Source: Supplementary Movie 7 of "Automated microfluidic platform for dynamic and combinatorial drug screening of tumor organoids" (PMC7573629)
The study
The authors build an automated microfluidic device with 200 small chambers, fed by overlying fluid channels, for culturing, imaging and drug-testing 3D cell cultures. They use it mainly with human pancreatic ductal adenocarcinoma (PDAC) material from several patients.

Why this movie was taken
It is part of the basic description of culture on the device and shows PDAC material from patient 2; companion movies show patients 1 and 3. Tumour-derived cells, passaged to single cells before loading, are embedded in a Matrigel-based gel in a chamber and supplied with growth medium, exchanged automatically about every 38 h during culture. No drug treatment is listed for this movie. It is a single greyscale panel, apparently phase contrast (used for growth imaging, 10x objective), with no fluorescent marker. The printed clock runs from 0 to 756 h over 190 frames, about 4 h per frame. A scale bar is drawn, but its length is not stated for this movie.

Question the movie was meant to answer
What happens over time to patient 2's cells in the gel on this device, in number, size, shape and position?

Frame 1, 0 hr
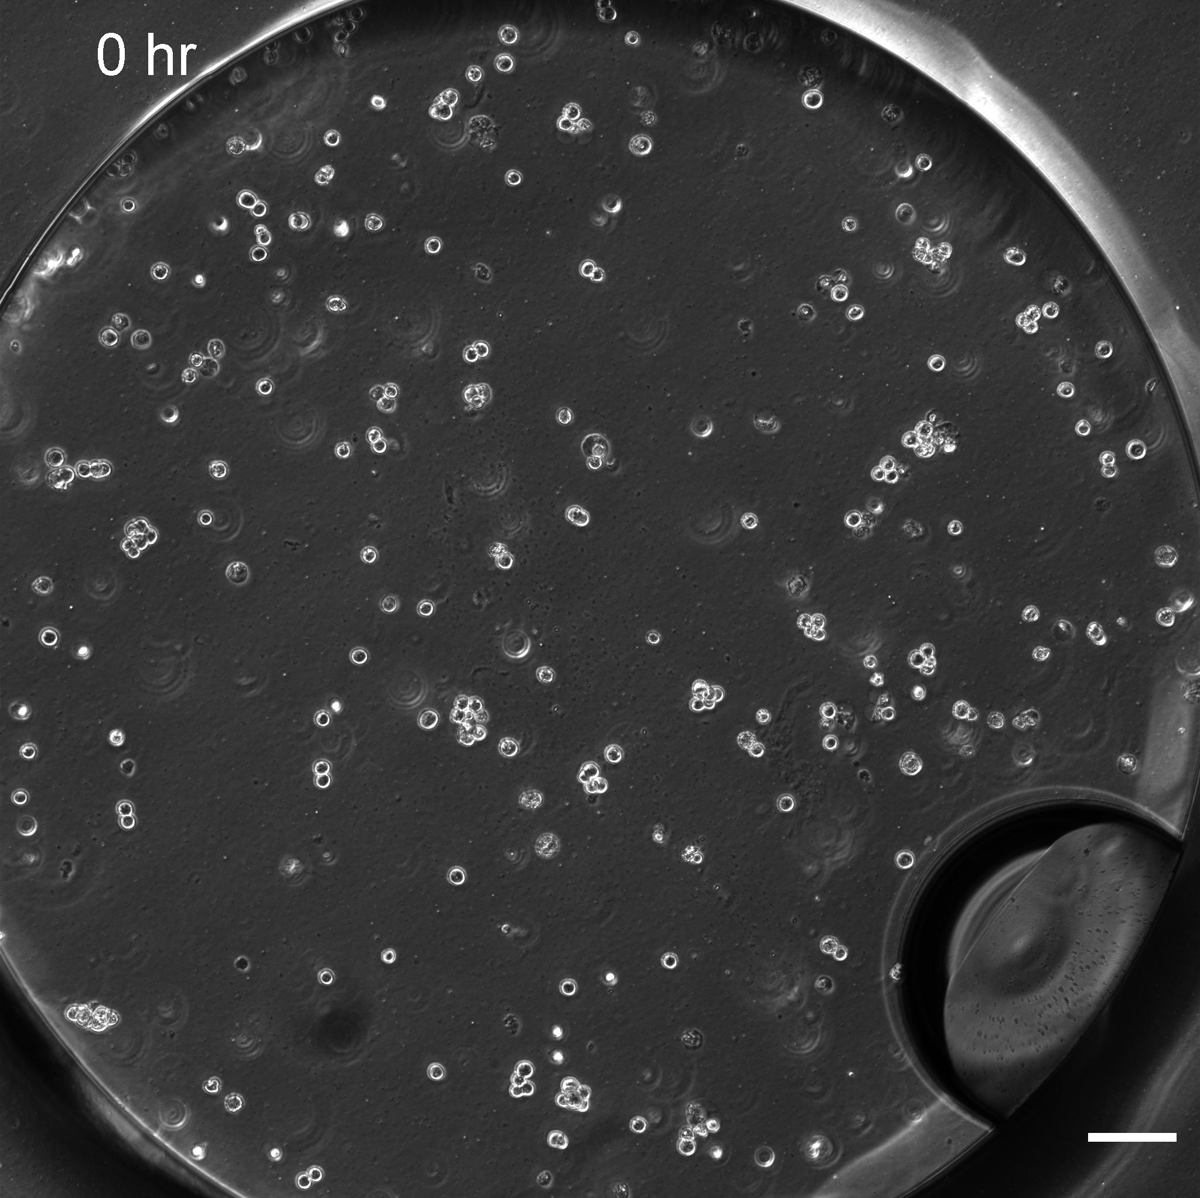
Pancreatic ductal adenocarcinoma cells from patient 2 have just been suspended in a Matrigel-based gel, a soft substitute for basement membrane, inside one chamber. Medium in the overlying channel feeds them by diffusion through the gel. In other organoid cultures, laminin-rich matrix and growth factors let a fraction of carcinoma cells survive dissociation, divide and rebuild polarised epithelium, often around a fluid-filled lumen. With no drug listed, the movie asks which cells here can do this over a month, and whether they grow in place, move or merge.

At present the cells are a dispersed starting population with no organised epithelium. Most are single and round, as expected of cells that have lost their neighbours and not yet gripped the matrix. Others sit in pairs or grape-like clumps of roughly three to ten, whose individual outlines remain distinct; these are probably incompletely dissociated or stuck together during loading, since no growth time has passed. Sharp cells lie beside blurred, ringed ones, so the population is spread through the gel's depth. Quality is mixed: smooth, phase-bright-rimmed cells look intact, while granular, ragged ones and small, intensely refractile bodies are probably damaged or dying, though phase contrast alone cannot establish viability.

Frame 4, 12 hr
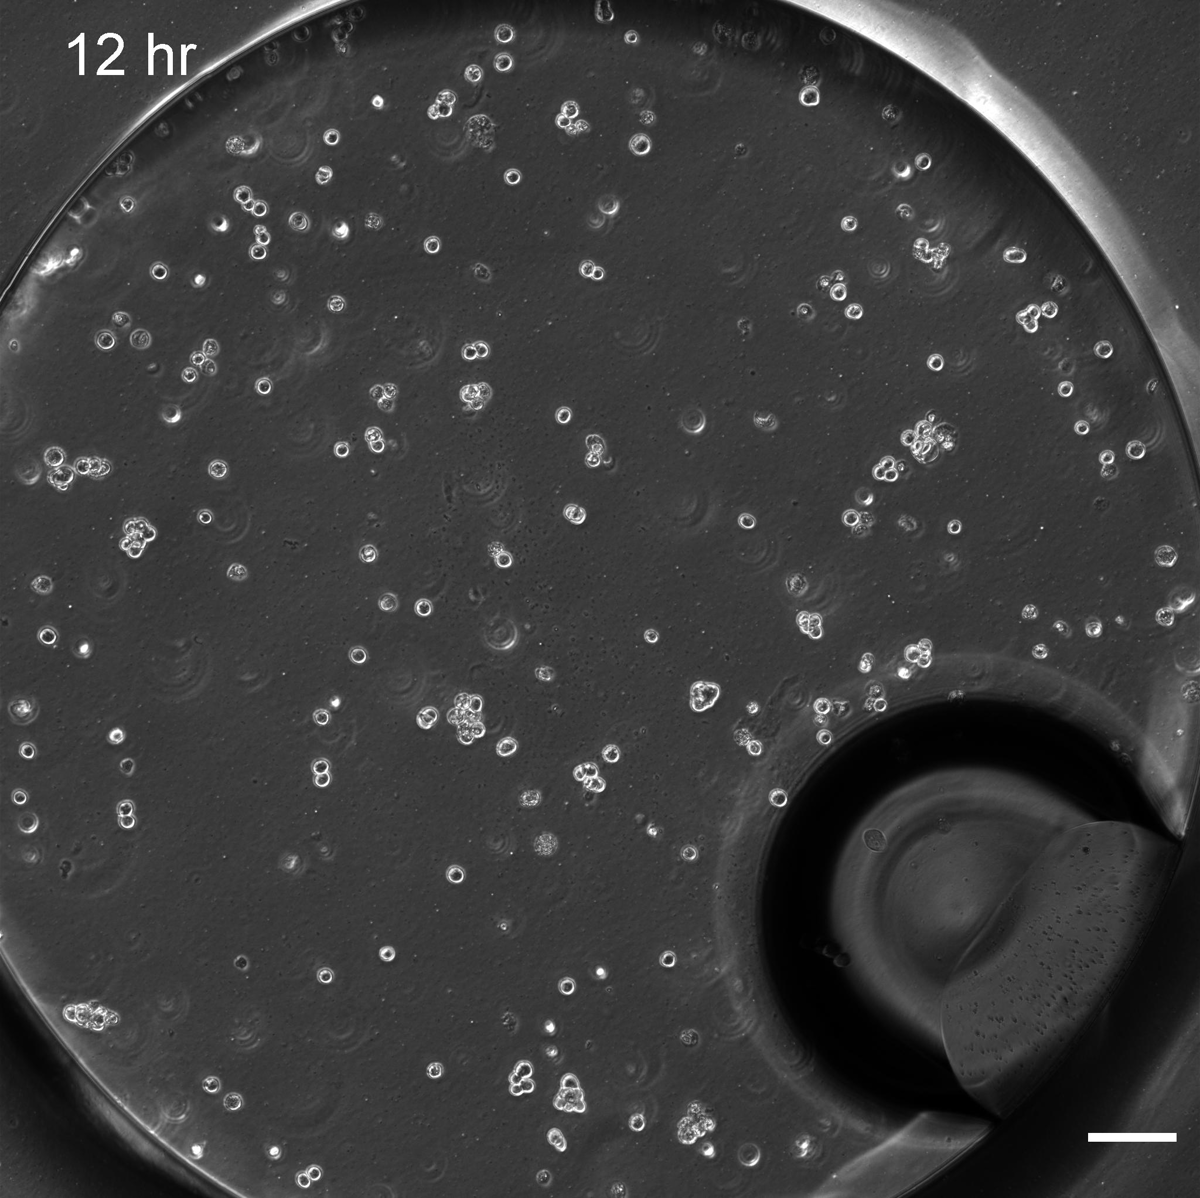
The carcinoma cells that started in contact are beginning to pull together into tighter aggregates, while the single cells stay round and in place. One clump near the chamber's centre keeps its separate lobes for about 4 h, then by 8 h shares a smoother, rounded-triangular outline, and several small groups near the lower edge also tighten. In other epithelial cells, such compaction comes from cadherin junctions spreading between neighbours and cortical actomyosin pulling them inward; that is probably happening here. It suggests these clumps contain live, adhesive cells rather than only passive debris. Other clumps remain lobed, and I see no clear wave of division, so growth has not visibly begun.

Singles hold nearly fixed positions, as expected of cells trapped in gel. A probable gas bubble expands at the chamber edge, nudging adjacent cells slightly. A clump remains faintly visible through its dark rim, so vanished cells there should not be counted as dead.

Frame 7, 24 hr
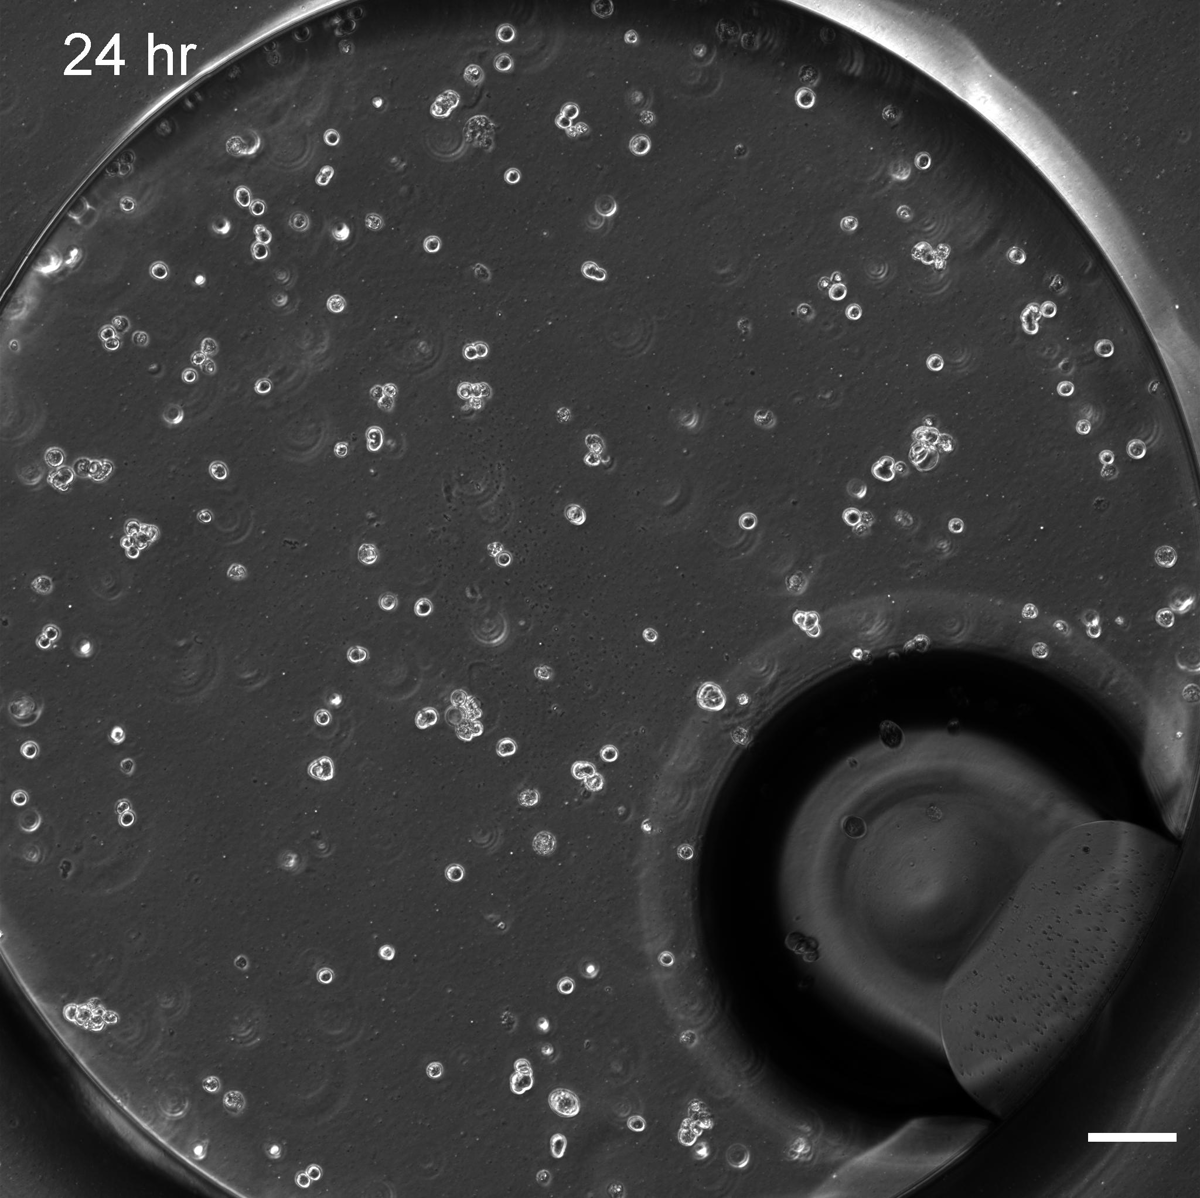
Compaction is now spreading to more of the carcinoma cells that began in contact, and the tightest groups are becoming smooth, rounded bodies. The central clump goes from a rounded triangle to nearly round by 16 h, and a lobed group near the lower edge closes into a compact oval by 20 h. Several pairs and a clump near the upper edge also lose the clefts between their cells. This supports active adhesion and cortical tension over passive sticking, since tension pulls a cohesive group toward a sphere. Larger clumps tighten only in part, perhaps because damaged members adhere poorly. The rounded bodies are not clearly hollow, so I would not call them cysts.

One or two isolated singles near the left edge now appear as pairs, possibly first divisions, though 4 h sampling cannot exclude a neighbour moving in. Most singles stay round and in place. The expanding bubble now hides more cells, so fewer visible there does not mean death.

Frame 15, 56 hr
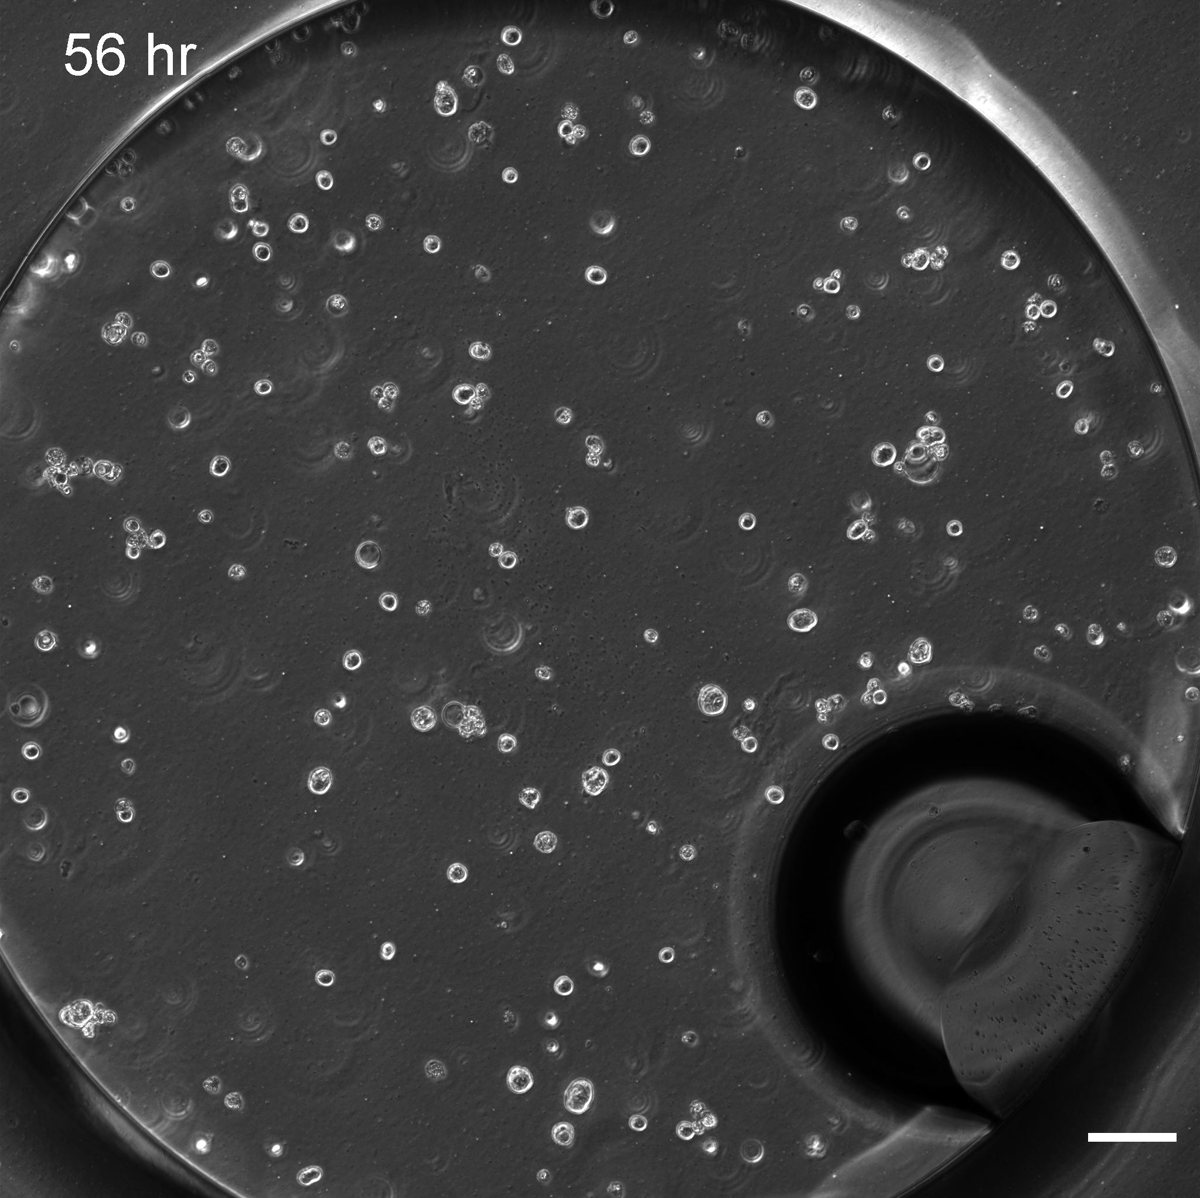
The carcinoma groups are finishing compaction and sorting into separate rounded units, while a few bodies swell instead of tightening. A cleft group above the bubble becomes a smooth oval by 36 h, and a lobed pair near the chamber's centre and a stacked group near the lower edge each close into one body. A clump near the left edge instead loosens into separate round bodies. Adhesive cells are probably rounding up together while damaged or poorly adherent neighbours are left outside, though I cannot identify lineages.

An isolated cell left of centre expands by more than half its starting diameter into a pale, thin-rimmed sphere, and similar spheres enlarge on the upper-right clump and on the irregular clump left of the lower centre. Fluid is probably entering them, either into an early lumen or into dying cells that have lost volume control; phase contrast cannot separate these. Most singles stay small and in place, so growth potential looks uneven.

The bubble peaks at about 32 h and then shrinks, uncovering intact-looking clusters, so the rise in visible cells there is not proliferation.

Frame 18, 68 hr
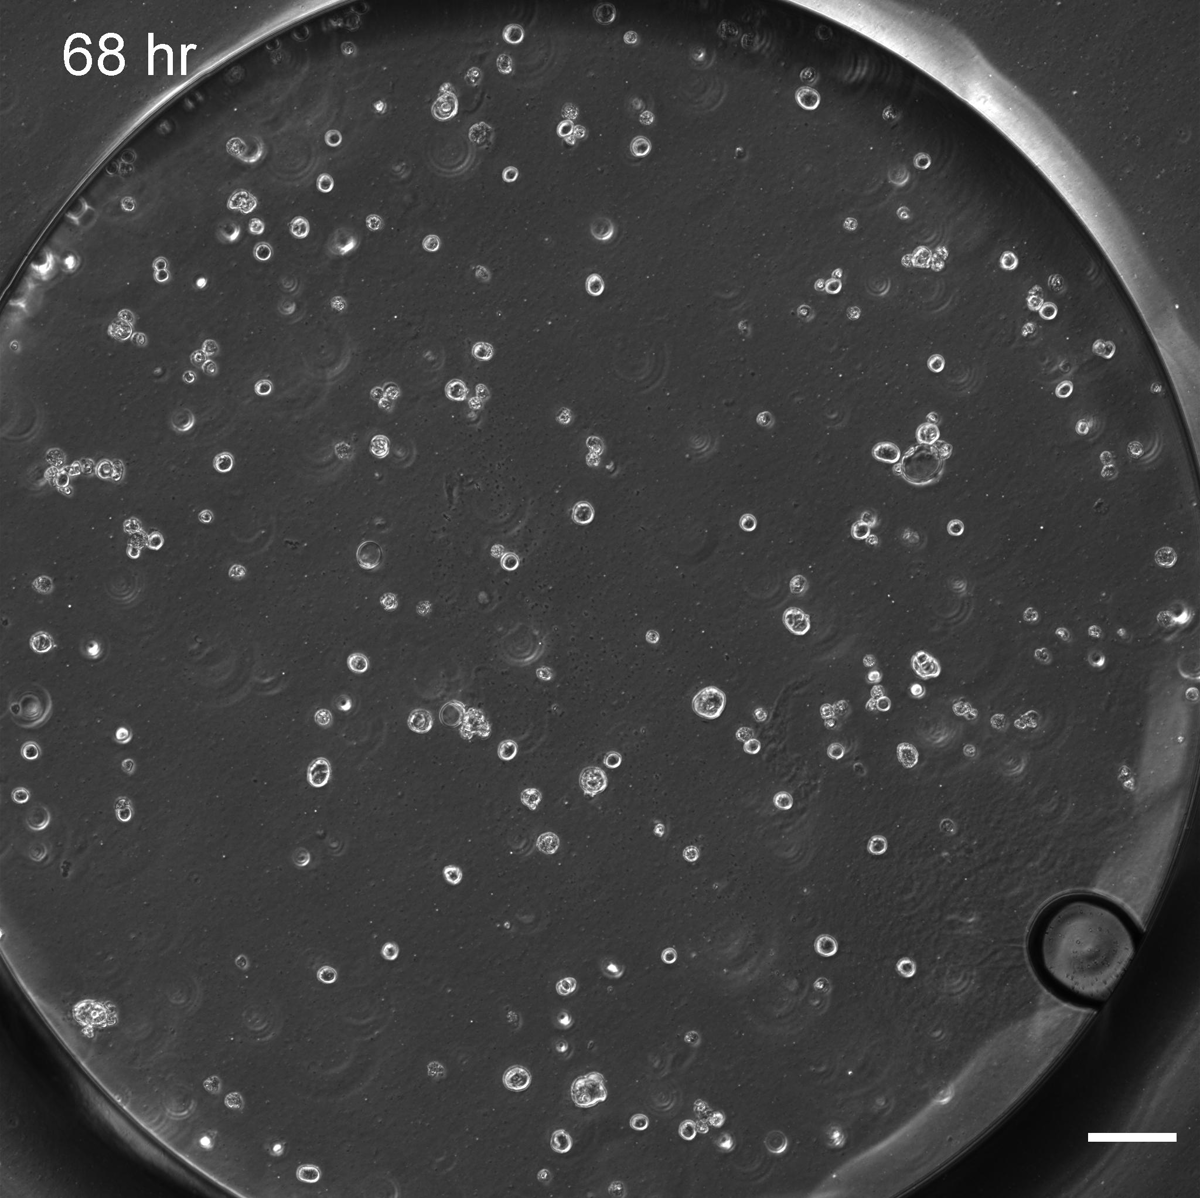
The surviving carcinoma cells are moving from simple aggregation toward early growth, while compaction reaches some of the slower groups. Left of the upper chamber, one isolated oval cell becomes two touching round bodies by 68 h, the clearest division candidate so far, though the 4 h gaps hide mitosis itself. A lobed group near the lower-left wall draws into a rounder mass, probably by continued junction formation and cortical tension. The thin-rimmed sphere on the upper-right clump keeps swelling beside still-separate cells, and by 68 h it is the widest part of that clump; the pale swollen single left of centre holds its size. Both fit fluid entry, as an early lumen or a ballooning cell.

Some rounded bodies, such as the one left of the bubble, are modestly larger, whereas most singles barely change, so growth remains uneven. A few bodies shift or change outline in different directions, perhaps through active remodelling against the gel.

The bubble collapses mostly after 60 h, revealing intact-looking cells. They persisted beneath it; their reappearance is not proliferation, and nearby displacement may be gel recoil.

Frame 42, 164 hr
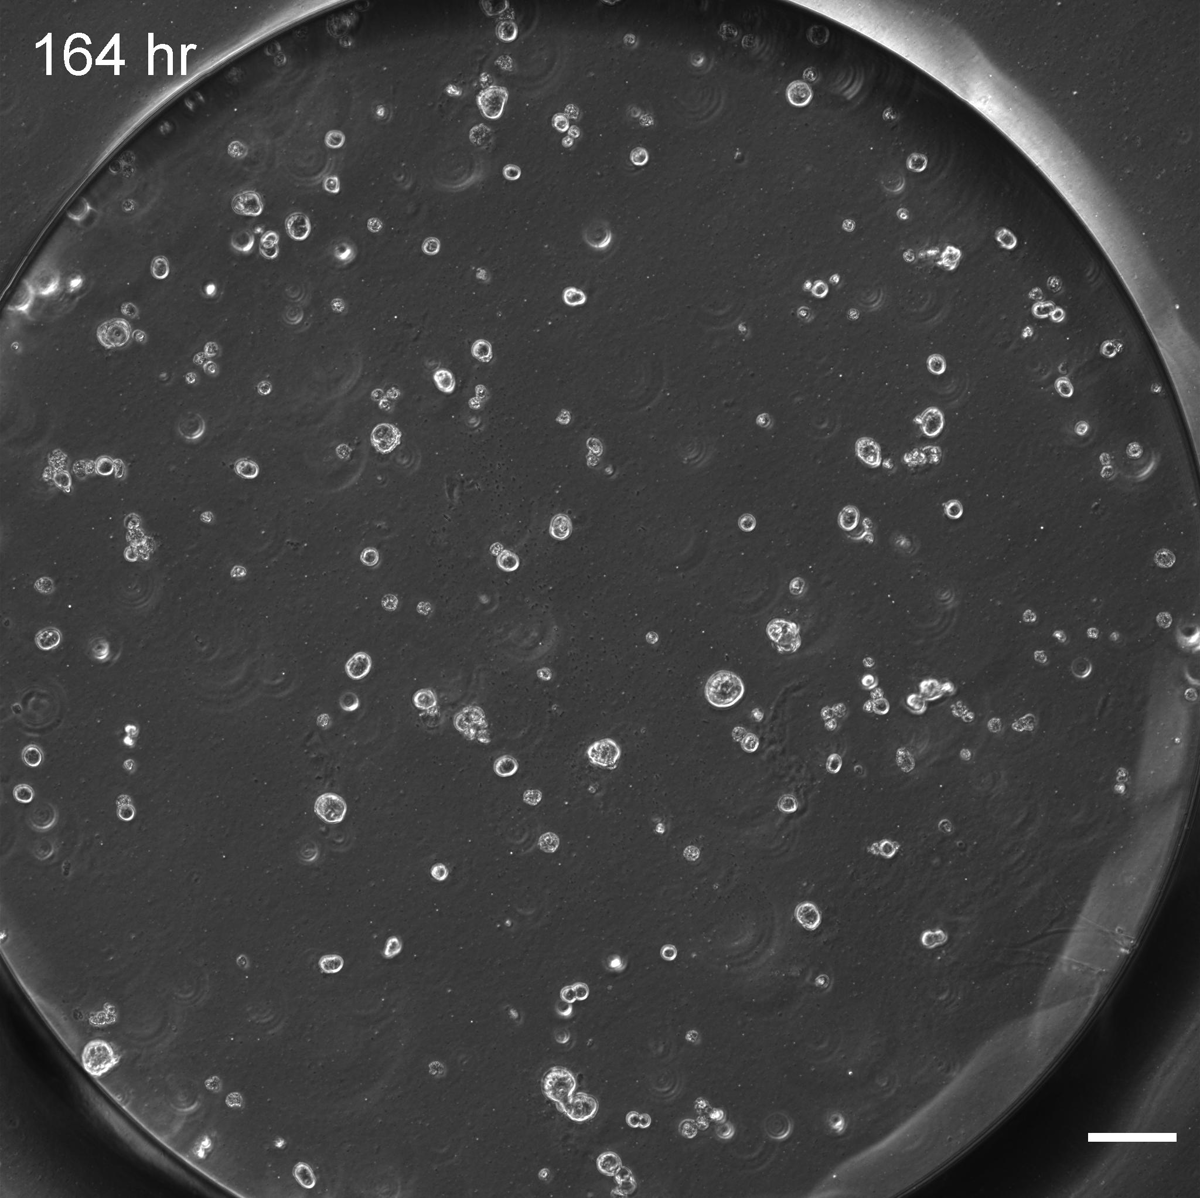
A minority of carcinoma cells are now growing and moving through the gel, separating themselves from an inert majority. At the lower-left wall, a rounded body pulls out of its mixed clump by about 96–100 h and moves off while the granular remainder stays behind. This supports the sorting idea: cohesive, live cells leave damaged neighbours. Rounded bodies elsewhere travel in different directions past stationary singles, so this is not mainly gel recoil; actomyosin traction and matrix remodelling probably drive it.

Two bodies near the lower edge converge, touch around 124 h and stay joined with a cleft, while the central-lower body takes in or covers a small neighbour. Enlargement therefore reflects contact and merging as well as proliferation. Just above the pair, an oval cell gains a waist from about 132 h and becomes a doublet, a likely division.

The pale spheres collapse. The upper-right one shrinks within 4 h, between 68 and 72 h, to a small granular body that partly re-inflates by about 100–112 h before shrinking again; the one left of centre deflates between 84 and 116 h, and the one left of the lower centre between 140 and 156 h. Such abrupt loss of volume means they held fluid, although bursting of dying cells would look similar where nothing re-inflates. Most singles remain unchanged, perhaps arrested or dead.

